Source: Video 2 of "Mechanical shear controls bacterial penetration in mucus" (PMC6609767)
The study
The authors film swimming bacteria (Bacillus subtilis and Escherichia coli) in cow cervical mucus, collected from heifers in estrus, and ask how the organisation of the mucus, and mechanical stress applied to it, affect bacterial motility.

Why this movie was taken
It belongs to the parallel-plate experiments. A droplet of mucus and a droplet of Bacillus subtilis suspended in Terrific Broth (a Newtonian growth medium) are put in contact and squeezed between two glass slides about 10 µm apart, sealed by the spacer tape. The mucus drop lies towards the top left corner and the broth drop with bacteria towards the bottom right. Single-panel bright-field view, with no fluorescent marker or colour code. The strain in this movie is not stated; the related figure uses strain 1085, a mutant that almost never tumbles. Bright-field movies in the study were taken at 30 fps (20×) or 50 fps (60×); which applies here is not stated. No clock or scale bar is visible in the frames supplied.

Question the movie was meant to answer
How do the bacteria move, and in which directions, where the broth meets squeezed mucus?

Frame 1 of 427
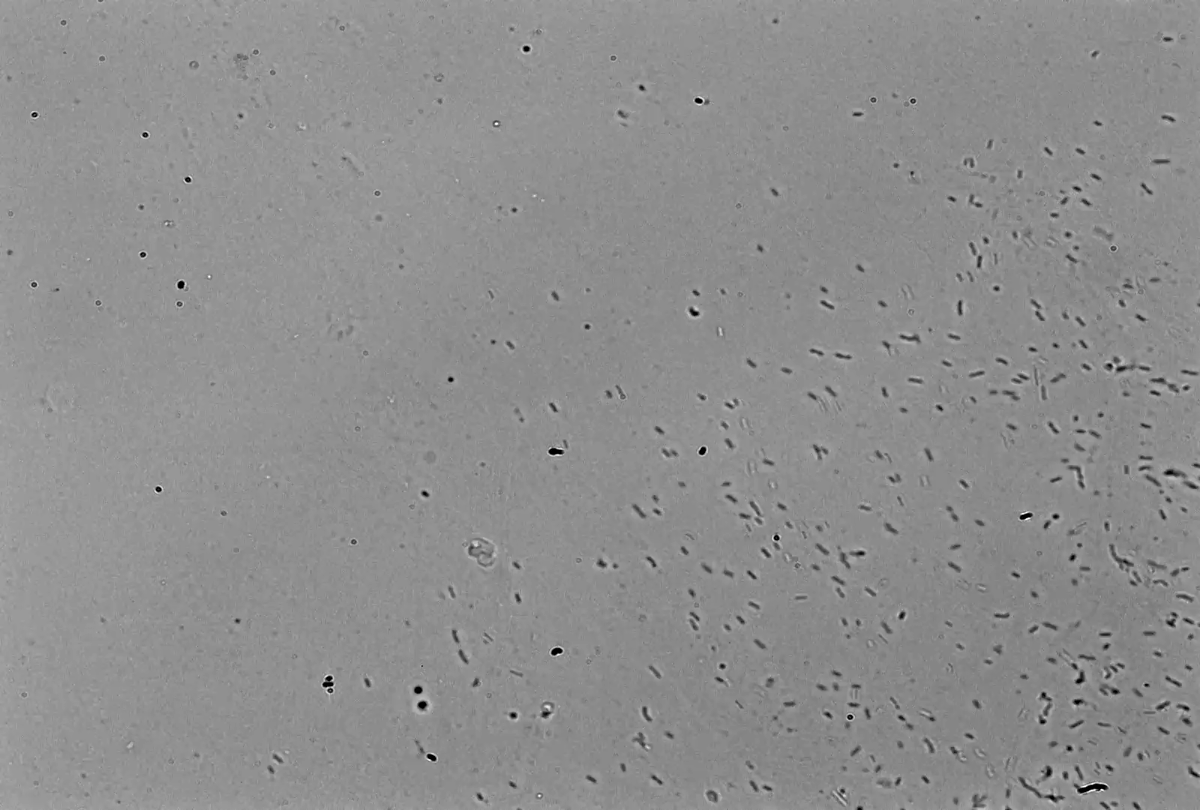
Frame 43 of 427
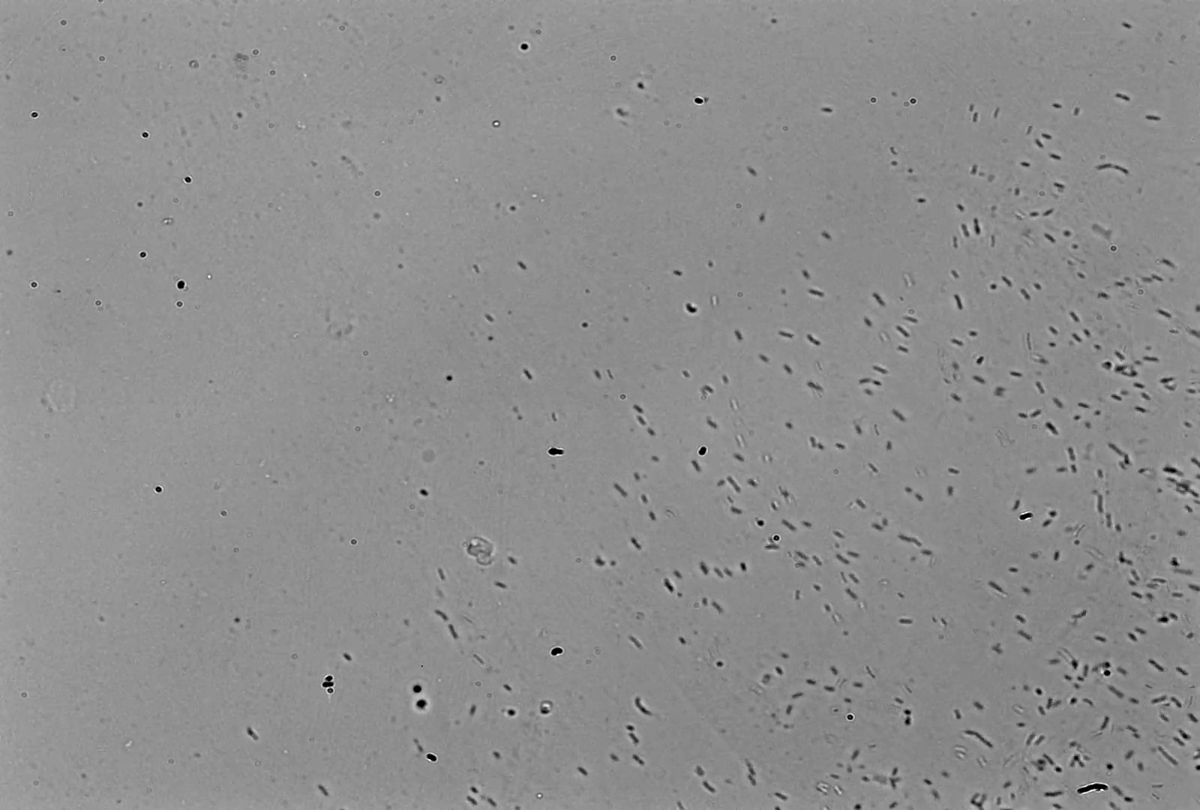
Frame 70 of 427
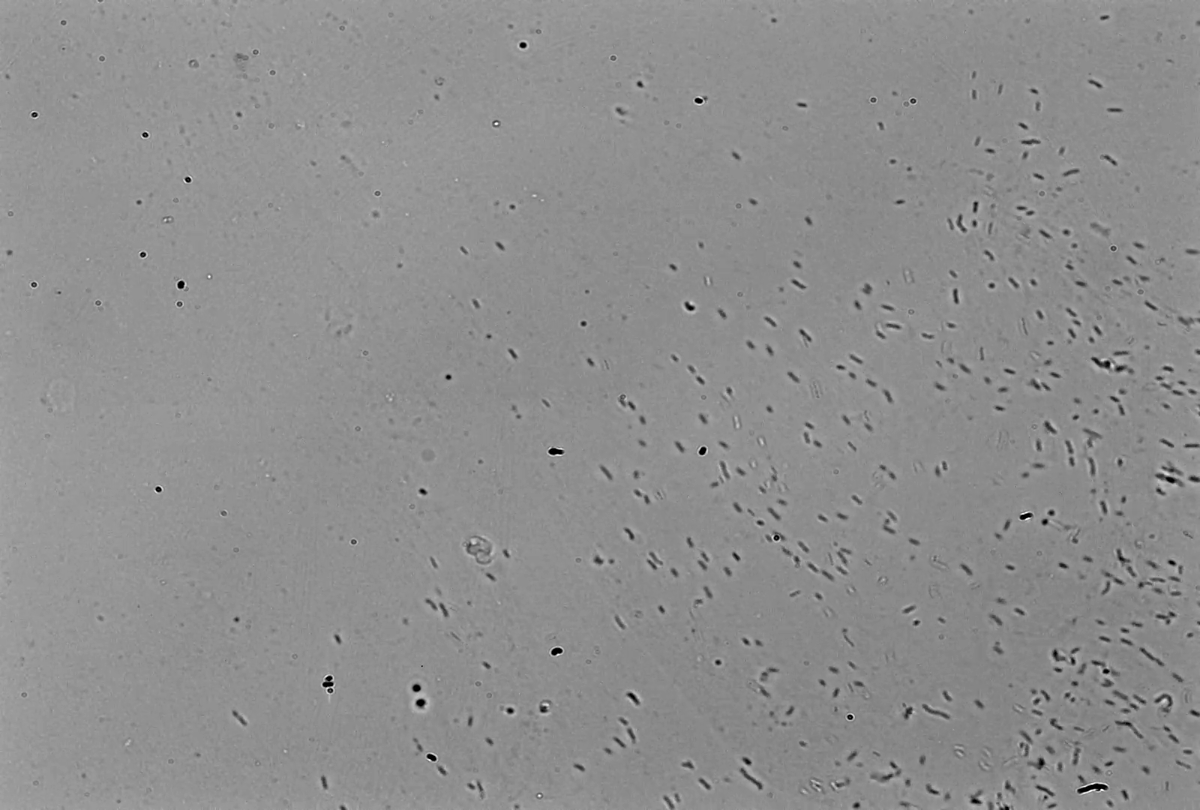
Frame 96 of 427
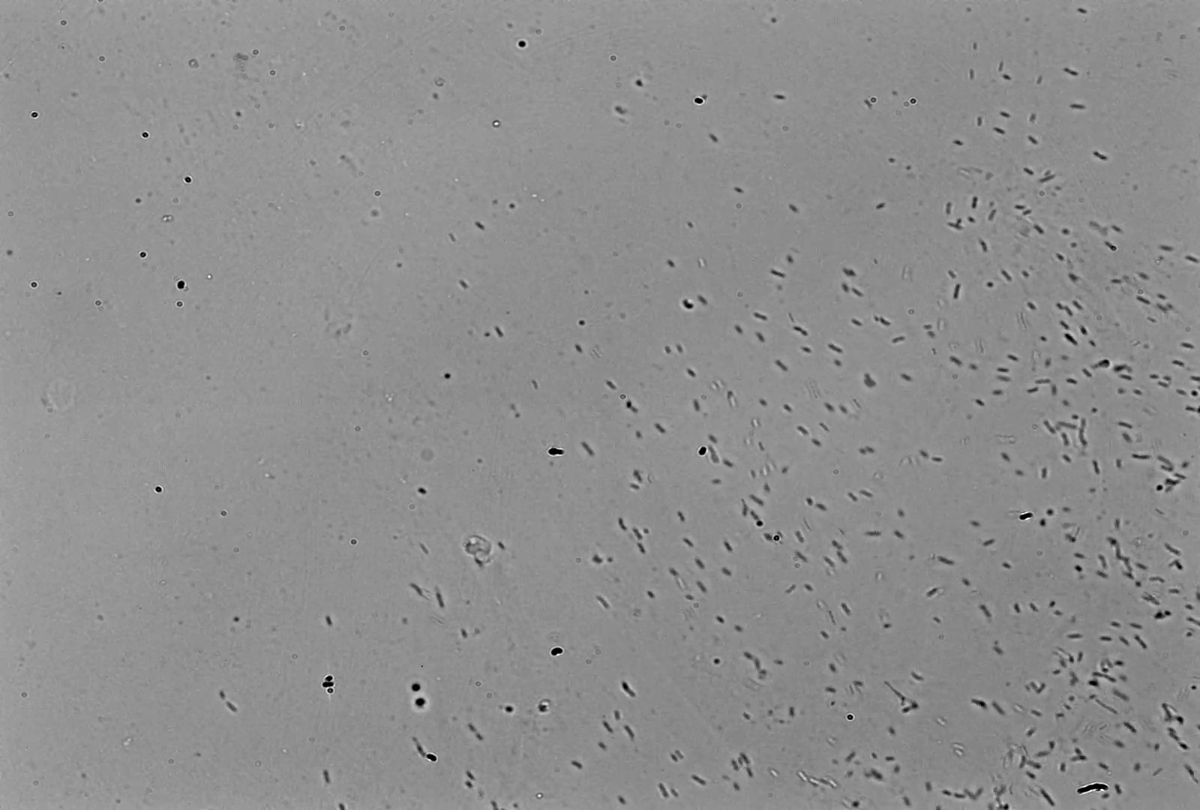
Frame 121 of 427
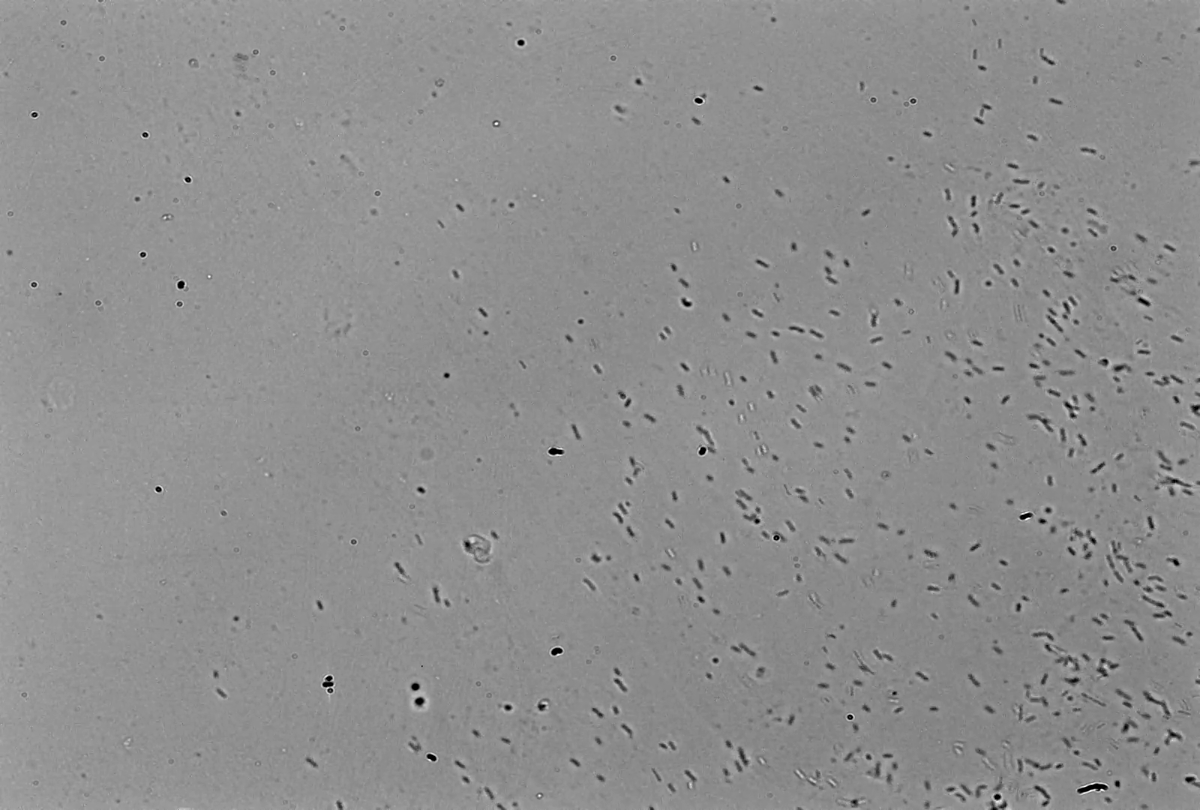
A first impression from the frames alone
A standing curved line of steeply oriented rods may mark the edge of a mucus tongue or strand. Seen: the notes treat steep files as local events that form and break. Across the sheets, steep rods recur along what looks like one long curve bordering the crowd, nearly from start to end, while individual cells come and go. In the first ~90 frames a faint beaded, steep line lies on the same curve. The leaders swim at a clearly shallower angle. Established: swimming rods align along walls and material boundaries. Inference: the cells may be swimming tangentially along a broth-mucus edge, perhaps a finger produced by squeezing, before entering along mucin fibres. Headings at the contact would then have two causes, boundary guidance and bulk alignment. Stuck cells or crowding could also produce a line.

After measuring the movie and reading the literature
Bacteria turn upwards at one fixed place
Where a drop of bacteria meets squeezed cow mucus, seven of eight followed bacteria turned steeply upwards at one fixed place, and others ran steeply in a second lane, as if following something standing still in the material, but the movie cannot show whether that is an edge of the mucus or a bend in its fibres.

Bacteria in this movie mostly swim up and left, from broth into squeezed mucus. The first reader saw steep cells recurring on one long curve and suspected the edge of a mucus tongue. I segmented rods in all 427 frames and followed them (2,086 tracks).

What speaks against the idea comes first. There is no single steep line. Steep cells recur in two standing patches at upper right, A (upper) and B (lower), plus an intermittent one, C. Between A and B cells run at only 41-47 degrees, with equal order on both sides. C's steep cells are fainter than the cells they cross, so probably at another depth. When all approaching cells are counted, not just those that end up steep, those entering B do not turn as a group: 5 of 18 turn up, 5 turn down. Cells cross B and C about as often as they cross lines drawn elsewhere. And the patches lie inside the crowd, not along its front.

What stands is this. At A, 7 of 8 approaching cells turned upwards, at times spread over frames 53-359, while boxes placed beside it gave median turns near zero. Steep tracks occur at A and B in every sixth of the film. They are moving cells. The early beaded line is a queue of bacteria released one after another into B.

So something fixed guides cells at A. Which thing is untested, because nothing is labelled and no second field exists. An edge is still possible there: no cell was caught crossing, against 2-5 on shifted lines, and cells on the left are sparser and less ordered. But eight tracks are few, tracks break up in that crowd, the order difference is not pinned to the curve, and no boundary is visible in averaged images. A bend in the guiding fibres is simpler. The heading changes gradually across A, and the source found passive rods held in fixed directions in squeezed mucus. Old tunnels or overlapping layers may add to the mixture of headings at B.

The source plots this field in Fig 1C, bends included, but its text describes parallel, straight paths with rare deviations in well-travelled regions. Figs 2, 6, 7 and the supplement add nothing on this point. No other supplied movie shows such a contact. I rate it a modest local detail: a new case of guidance by mucus order, with the edge reading left open at one spot. Labelled mucin, a dye in one drop and depth scans would decide.

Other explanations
1. Guidance along the edge of a mucus tongue or strand (the reader's idea), about 25%, and only for A. FOR: 7 of 8 turn, 0 crossers against 2-5, one-sided fall in order (S 0.20 left with 26 tracks, 0.71 right with 45) and in rod density (4.5 against 14-20 per 10,000 px). AGAINST: crossers at B and C are as common as on shifted lines; no step between A and B; no optical edge in median or mean images, where faint lines and fringes run across much of the field; the order difference at A persists when the line is moved 60-90 px right (0.52, 0.43), so it is not pinned to the curve; dense tracks break up at A, which lowers crosser counts.
2. Reuse of tunnels burrowed by earlier cells, about 10%; may add to either reading. FOR: single-file release at B; source infers tunnels lasting seconds. AGAINST: steep tracks that begin inside B start across about 28 px (x 1091-1119) and run in several lanes. Not directly tested.
3. Overlap of layers at different depth: likely at C; not shown at A or B (contrast p 0.18, 0.35), although rod area differs weakly at both (p 0.04, 0.02) and halo at B (p 0.01). Could explain why B carries both steep and crossing cells. About 10% as the main account.
4. Stuck cells or crowding alone: <5%. Collisions as the cause of single turns were not tested.

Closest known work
Nearest: PMC6609767 (source, opened): same field plotted, alignment ascribed to nematic mucus order. Left as new: the place-fixed upward turn at A and the standing steep subset at B, neither described in its text. PMC7801662 (opened at passages): green algae reorient and scatter at a known, sharp viscosity step when arriving at a small angle; similar boundary idea, but an alga, and scattering away instead of following. By search listing only, not opened: PMC9834246 (active particles at sharp viscosity gradients); PMC5466690 (bovine sperm clusters in viscoelastic fluid). Searches for bacteria following a liquid-crystal director returned no matching swimming paper in this collection; this is a limit of the search, not evidence that none exists.

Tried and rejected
Stuck cells as the whole cause. Repeated frames and drift. One steep line from top to bottom. A barrier at B or C: crossers equal those on shifted lines. Turning as a general property of the lanes: my first list kept only tracks already steep, which was biased; the unselected test keeps it for A and drops it for B. A strand as the beaded line. Turning per pixel as a marker of broth pockets: too noisy. Cells leaving the lanes: only 1 measurable exit at A and 4 at B, too few. Scale: bar in Fig 1C gives about 0.38 um per pixel by eye, which fits 20x and so 30 fps, but landmarks suggest the movie may be squeezed vertically about 10%; speeds stay in px per frame and angles may be a few degrees low.

